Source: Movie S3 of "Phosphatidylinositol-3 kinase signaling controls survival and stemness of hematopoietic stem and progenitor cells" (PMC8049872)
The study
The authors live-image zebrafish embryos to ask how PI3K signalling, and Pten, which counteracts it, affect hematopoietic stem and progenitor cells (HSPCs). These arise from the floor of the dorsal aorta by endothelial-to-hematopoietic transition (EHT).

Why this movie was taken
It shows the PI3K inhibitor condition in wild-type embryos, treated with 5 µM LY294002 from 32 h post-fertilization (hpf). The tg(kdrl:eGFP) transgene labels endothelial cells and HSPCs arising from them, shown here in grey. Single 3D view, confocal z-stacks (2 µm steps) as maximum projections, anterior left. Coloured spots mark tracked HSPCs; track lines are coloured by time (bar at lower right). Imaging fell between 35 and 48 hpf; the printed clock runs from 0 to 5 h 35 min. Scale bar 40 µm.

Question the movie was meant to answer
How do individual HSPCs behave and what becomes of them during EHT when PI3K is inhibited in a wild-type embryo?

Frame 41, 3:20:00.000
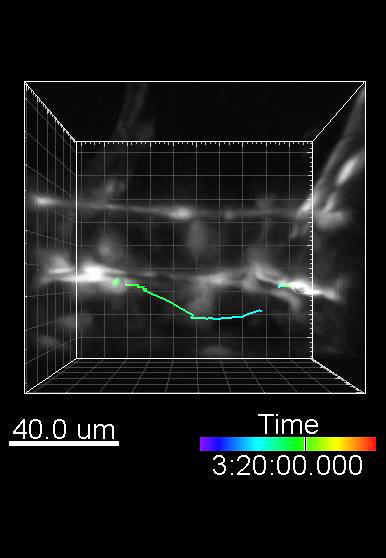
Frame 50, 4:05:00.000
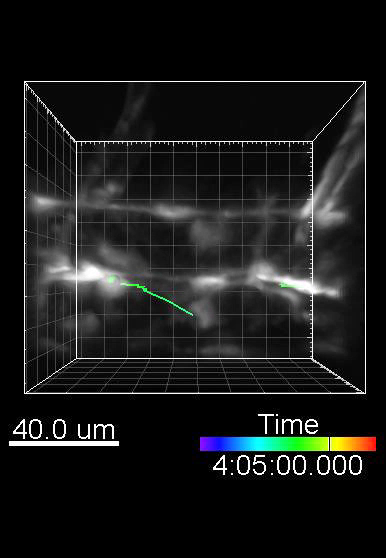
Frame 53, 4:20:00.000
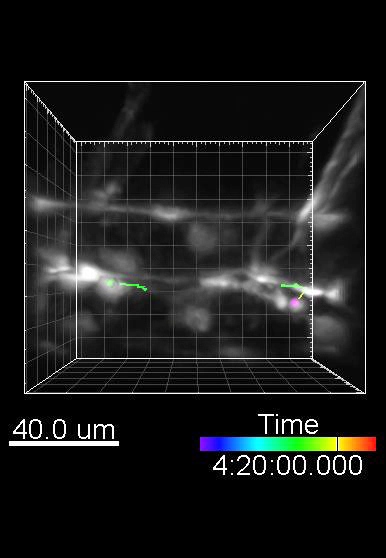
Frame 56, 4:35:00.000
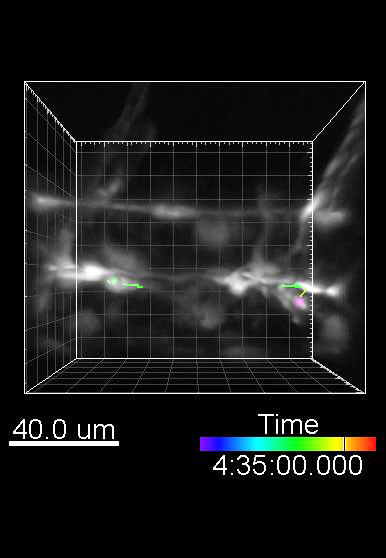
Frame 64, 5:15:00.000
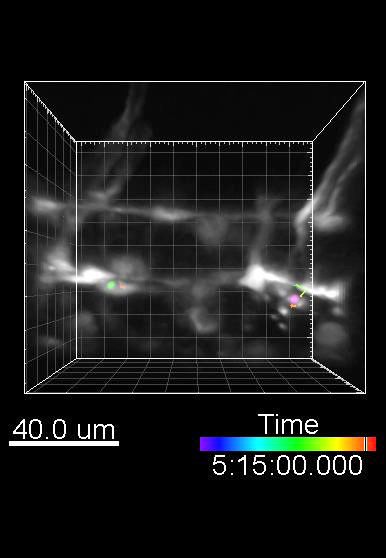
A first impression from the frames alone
A cell breaks up only after a prolonged, hinged exit under PI3K inhibition. Frames: a curved process stays attached at its anterior end beneath the floor from about 3:00 to 4:05. It ends in two small round bodies by 4:20, is a lobed mass at 4:30-4:50, and is scattered pieces about 2-4 um across by 5:10-5:15. Established: cells in normal EHT can bleb, and Akt signalling supports survival. Inference: the cell probably died by apoptosis once it lost contact with the wall, so the PI3K-sensitive step may be survival after exit rather than exit itself. Both high PI3K (Pten loss) and low PI3K could then lead to fragmentation. One cell and no control cannot show that the drug caused it.

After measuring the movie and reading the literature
Emerging blood stem cell disintegrates under PI3K inhibitor
In one zebrafish embryo given a PI3K inhibitor, one of the two tracked cells falls to pieces under the aorta after hanging there as a crescent, an event the authors already show, count and discuss.

What cannot be tested comes first: this movie has no death reporter, membrane label, optical sections or matched untreated control. It shows one embryo with two tracked cells, and one of the two breaks up.

Blood stem cells leave the zebrafish aorta by bending out of its floor. Here a curved process, joined to the floor at its front end, is clear from about 3:10 and fainter before. By eye it is smooth at 4:05, lumpy at 4:10 and two round bodies by 4:20. The first separate speck appears about 4:40, and pieces mostly about 2-4.5 µm across lie scattered by 5:10-5:30. With the tracking overlay masked, fine texture rises from 4.35 to 9.06, and in the strip below to about 12, while matched anterior areas stay flat. It passes its earlier range only at 4:20, and other areas without break-up reached high values at times, so it supports the picture but is not specific. No splice explains it. The observation is real.

The explanation is partly right. Death fits best, because pieces persist and spread. But the reader tied death to loss of wall contact. A bright bridge to the floor remains at 4:10-4:15, when lumps are first seen, and is clearly lost only after 5:10. Against my reading, the bridge dips at 4:20, and a projection can fake a bridge. In the one mutant cell that shatters in Movie S1, fragments form at the floor, but without a long hinged crescent. So the movie cannot place the PI3K-sensitive step after exit. Nor is long attachment unusual: normal cells bleb, extend for hours and keep a last membrane foot. The tracking spot jumps about 5.6 µm onto the fragments, so cell identity is assumed.

The event is not new. The supplement names this movie for it, and Fig 3e-g mark the crescent with an arrowhead and its remains with asterisks. The paper counts 6 of 15 emerging cells apoptotic with the drug and 0 of 24 without, and argues that both too much and too little PI3K signalling kill emerging cells, which is the reader's two-sided idea. Caspase and acridine orange results are given for mutants, and I found none for drug-treated wild types, so apoptosis of this cell is inferred. The nearest other paper opened, PMC6105311, shows similar bursting after loss of flow or with a myosin mutant.

What remains is the order in one cell: hinged stall, lumps, then separation. It needs membrane-labelled sections with a caspase reporter, treated and untreated.

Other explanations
1. Normal blebbing or amoeboid extension of a live cell. For: blebs, extensions and a membrane foot occur in normal EHT (PMC6105311); explains the crescent. Against: separate pieces persist and spread. About 5%.
2. Pieces come from a different cell than the tracked one. For: about 5.6 µm track jump; projection. Against: lumps form in place along the process; the authors mark the process itself (Fig 3e). About 15% that the floor-tracked cell is not the one; few per cent that nothing died.
3. Phototoxicity or sick embryo. For: one embryo, long imaging. Against: paper's 0 of 24 control cells; 1 of 2 tracked cells here stays whole. Light dose not tested. About 8% as sole cause.
4. Death after detachment, the reader's idea. For: bridge dip to 0.46 at f53; released cells burst in sih morphants. Against: bridge at f51-52 and 0.63-0.80 at f55-62; in S1 fragments form at the floor (1 cell). About 30%.
5. Macrophage attack: known to kill HSPCs after engulfment (PMC9524573); macrophages not labelled, untested. About 10% as contributor.
Rivals 2-5 can overlap with the main explanation, so these do not sum to 1.

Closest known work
Nearest: PMC8049872 itself (passages and Figs 1, 3, 4 opened): same event, drug and conclusion. Left as new: only the order within this one cell (hinged stall, lumps, then separation), untested.
PMC6105311 (passages opened): normal EHT with blebs, extensions hours before exit, last membrane foot, mean time to exit 5.48 h from cup stage (n = 66); cells bursting in sih morphants and with a Myl9b mutant; cites fragmentation during EHT (runx1 knock-down) and after it (scl-alpha). Same appearance, other perturbations.
PMC11136496 (passages opened): two emergence modes and last attachment point; no PI3K death in what I read.
PMC9524573 (passages opened): HSPC death after macrophage engulfment, in the CHT.
Kissa & Herbomel 2010: not opened; known through citations in checks.

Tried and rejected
Blob counting: grid lines give false hits and it missed the visible S1 break-up, so counts are not used. Unmasked texture was inflated by the tracking spot; replaced by the masked version. Early crops cut off the lower pieces; redone in a check. Track as proof of identity: rejected (jump). Loss of contact as trigger: not supported, not excluded. Contact test has no independent positive control. Searches: no other report of EHT death under PI3K inhibition among the hits.

